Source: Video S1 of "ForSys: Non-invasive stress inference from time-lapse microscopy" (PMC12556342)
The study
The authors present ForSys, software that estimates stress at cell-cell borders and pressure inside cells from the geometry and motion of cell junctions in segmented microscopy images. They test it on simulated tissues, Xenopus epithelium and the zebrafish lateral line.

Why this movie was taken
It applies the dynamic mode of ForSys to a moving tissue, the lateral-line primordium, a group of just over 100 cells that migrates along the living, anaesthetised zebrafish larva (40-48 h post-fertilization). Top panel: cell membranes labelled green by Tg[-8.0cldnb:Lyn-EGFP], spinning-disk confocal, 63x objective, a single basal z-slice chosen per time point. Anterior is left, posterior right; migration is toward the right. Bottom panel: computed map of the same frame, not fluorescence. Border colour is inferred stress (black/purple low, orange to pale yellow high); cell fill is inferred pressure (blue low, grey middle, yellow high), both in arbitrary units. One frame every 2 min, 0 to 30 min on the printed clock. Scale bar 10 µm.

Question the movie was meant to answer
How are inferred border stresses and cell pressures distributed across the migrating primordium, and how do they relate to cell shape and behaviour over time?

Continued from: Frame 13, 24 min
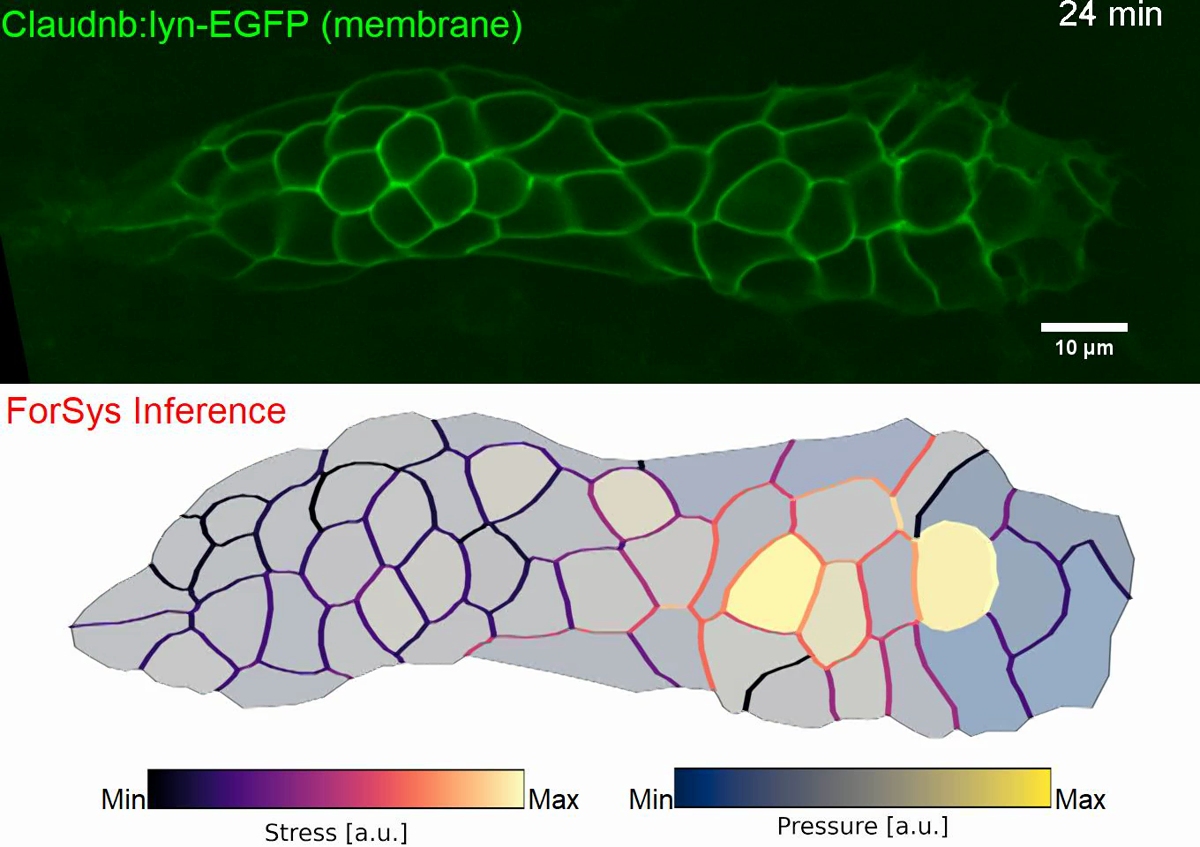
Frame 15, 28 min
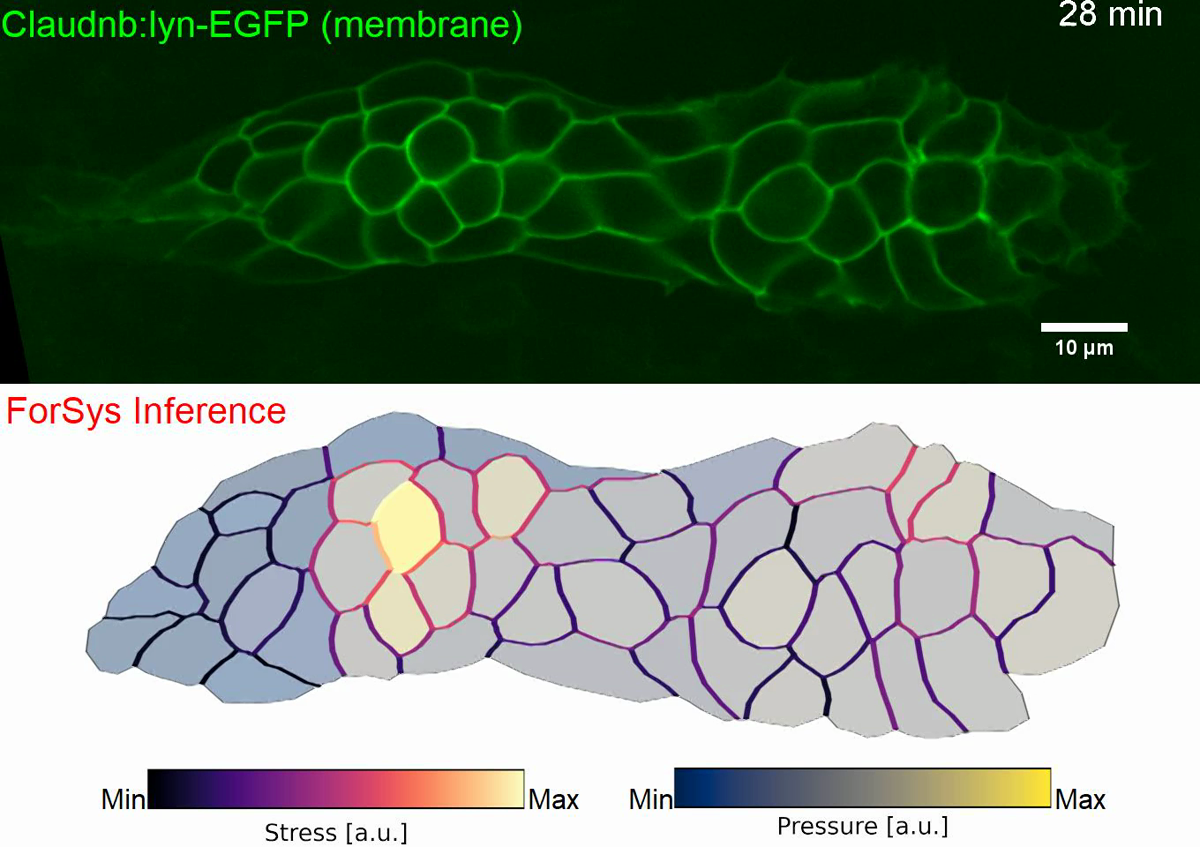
The primordium's trailing cells keep their compact arrangement, with the same four cells still meeting around the short central contact they have shared since 0 min, which points to a stable proneuromast core rather than a passing slice shift. The roundest cell, flattened at 24 min, rounds up again, so that flattening was reversible, and an elongated cell just ahead also becomes rounder.

Inferred pressure now peaks in that re-rounded cell and one cluster neighbour, with raised stress around the group and low values behind it. Cortical tension or crowding could contribute. At the front, the broad cell becomes squarer as its pressure falls, yet its basal outline stays small, about 64 µm². The large cell becomes rounder while losing its peak, so shape alone does not explain the map. The leaders' brief pressure surge at 26 min coincides with redrawn, poorly constrained outlines.

Compaction resumes: the cluster advances about 3.2 µm, the large cell 2.4 µm, and the broad cell and tip about 1.5 µm. The large cell remains undivided.

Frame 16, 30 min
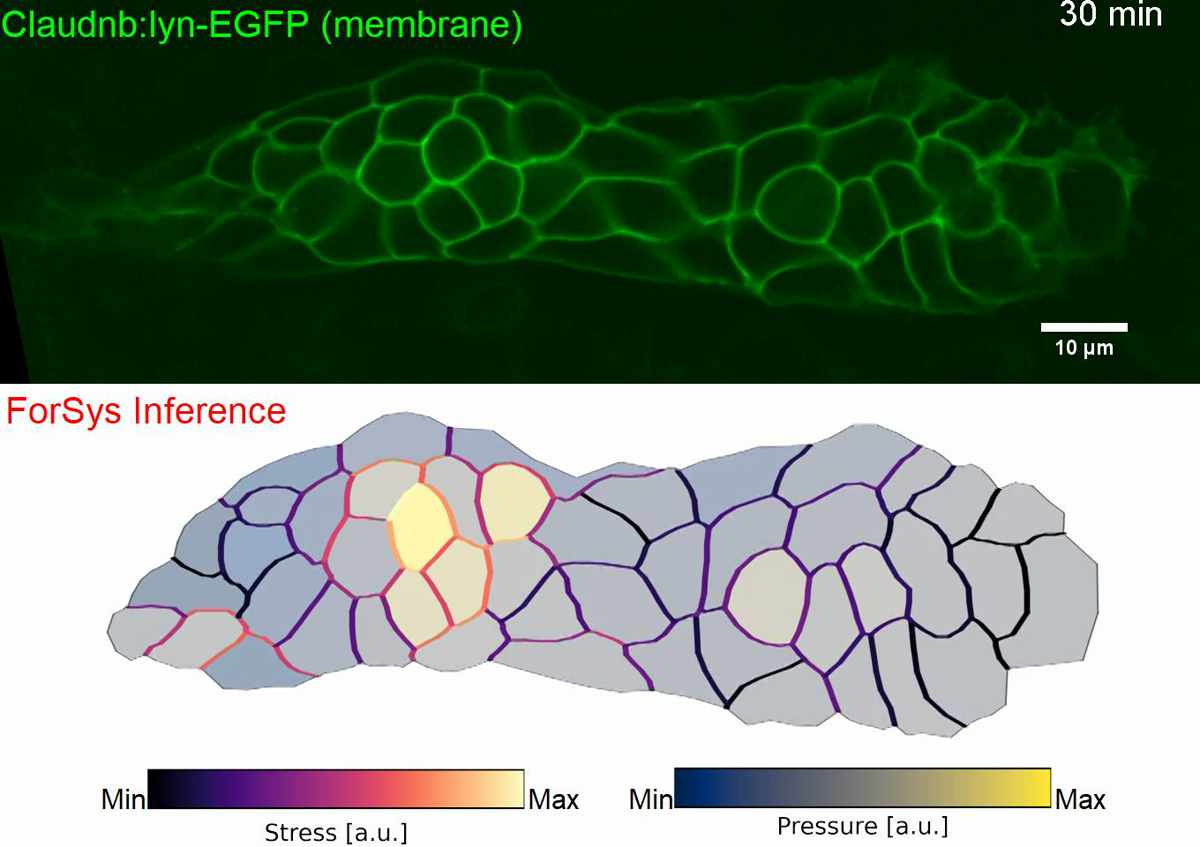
A cell in the primordium's front half now appears to divide while the group keeps crawling. The broad cell behind the leaders, compact at 28 min, stretches to about 13 µm obliquely toward one flank and pinches in on both sides of its middle, leaving two similar rounded lobes joined by a waist. This is the shape of cytokinesis, and it completes a plausible mitotic sequence with the rounding and basal shrinkage between 12 and 24 min. Without a nuclear marker, and with a single frame, separate daughters are not shown. From other work, Wnt acting through Lef1 supports proliferation in the leading zone (PMC7841142).

The map draws the dividing cell as one outline, with intermediate pressure and low-stress borders. In cultured cells rounding force is lost as they elongate for cytokinesis (PMC7423972), so a real drop is possible, but stress also falls to near minimum around the leaders, which are remodelling ragged protrusions.

The trailing cluster and large cell advance about 2 and 1.5 µm and the tip 1-1.5 µm, so compaction nearly stops. The four-cell core persists; pressure stays highest in its re-rounded cell and is raised in close neighbours and the rounded cell just ahead, which cortical tension or crowding could explain. The rearmost cells taper into a faint strand, so their new stress is weak evidence. The large cell is rounder and locally most pressurised, but undivided.

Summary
The lateral-line primordium moves as a joined epithelium: protrusive leaders explore ahead while compact followers assemble future neuromasts. From other work, leaders follow Cxcl12a through Cxcr4b, trailing cells clear it through Ackr3b (PMC7688310), and FGF organises apically constricted rosettes. Lyn-EGFP shows only a basal slice of this, not the signals.

Over 30 min, the trailing cluster and the large cell behind the leaders each advanced about 23 µm, but the visible tip only about 9 µm, so the front compacted. The gap between cluster and large cell widened from about 40 to 43.5 µm by 8 min and returned to 40 µm by the end. The tip stalled at 10-16 min, recovered by 20 min, and kept remodelling protrusions. One flank junction rearranged at 18-24 min, exchanging neighbours. Four trailing cells met around a short contact throughout, probably a proneuromast core. The broad cell behind the leaders rounded up by 24 min and pinched at its middle at 30 min, most likely dividing; the large cell did not. No cluster was deposited, though the rear tapered into a faint strand. Inferred stress repeatedly shifted between front and trailing cluster.

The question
The movie answers this partly. Each map is scaled to its own range, so only patterns within a frame can be compared. Stress and pressure are uneven and changeable, without a fixed front-to-rear gradient: peaks lie in the leading half at 0, 12-18 and 24 min, in one flank pair at 8 min, and in the trailing cluster at 2-6, 20-22 and 28-30 min. The steadiest feature is the large cell, always well above its frame's median pressure. The link to shape is loose: that cell is most pressurised both as an oval and when round, and the cluster stays round while its stress collapses at 8 and 16 min. The dividing cell's pressure peaked at 18 and 24 min during rounding and was intermediate by 28-30 min, but was also low in between. Junction speed, redrawn outlines, short borders and poorly constrained edges may contribute. Without independent force measurements, no cause is established.

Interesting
First, followers closed on the leaders, shortening the distance from large cell to tip from about 53 to 39 µm, nearly all of it ahead of the broad cell. This could mean leaders and followers advance in alternating bursts. I am confident of the shortening in this slice, less so of the cause, because thin protrusions may be missed. Full-depth imaging with mosaic actin labelling, then leader ablation, would test it.

Second, the same four trailing cells kept a short central contact in basal section for all 30 min, while their stress values swung widely. Rosettes constrict apically, so this may be the basal side of a stable proneuromast core. Confidence is high for the contact, moderate for its meaning. Volumetric imaging with an apical junction marker, with and without FGF inhibition, would test it.

Third, the cell that rounded and pinched was not the one with the most persistent pressure. The large cell may be in prolonged G2, compressed, or simply wide at its base. I am fairly confident of the division, although only the last frame shows the furrow. A nuclear and cell-cycle reporter, longer imaging and laser cuts of both cells' borders would test whether inferred pressure tracks mitotic rounding.

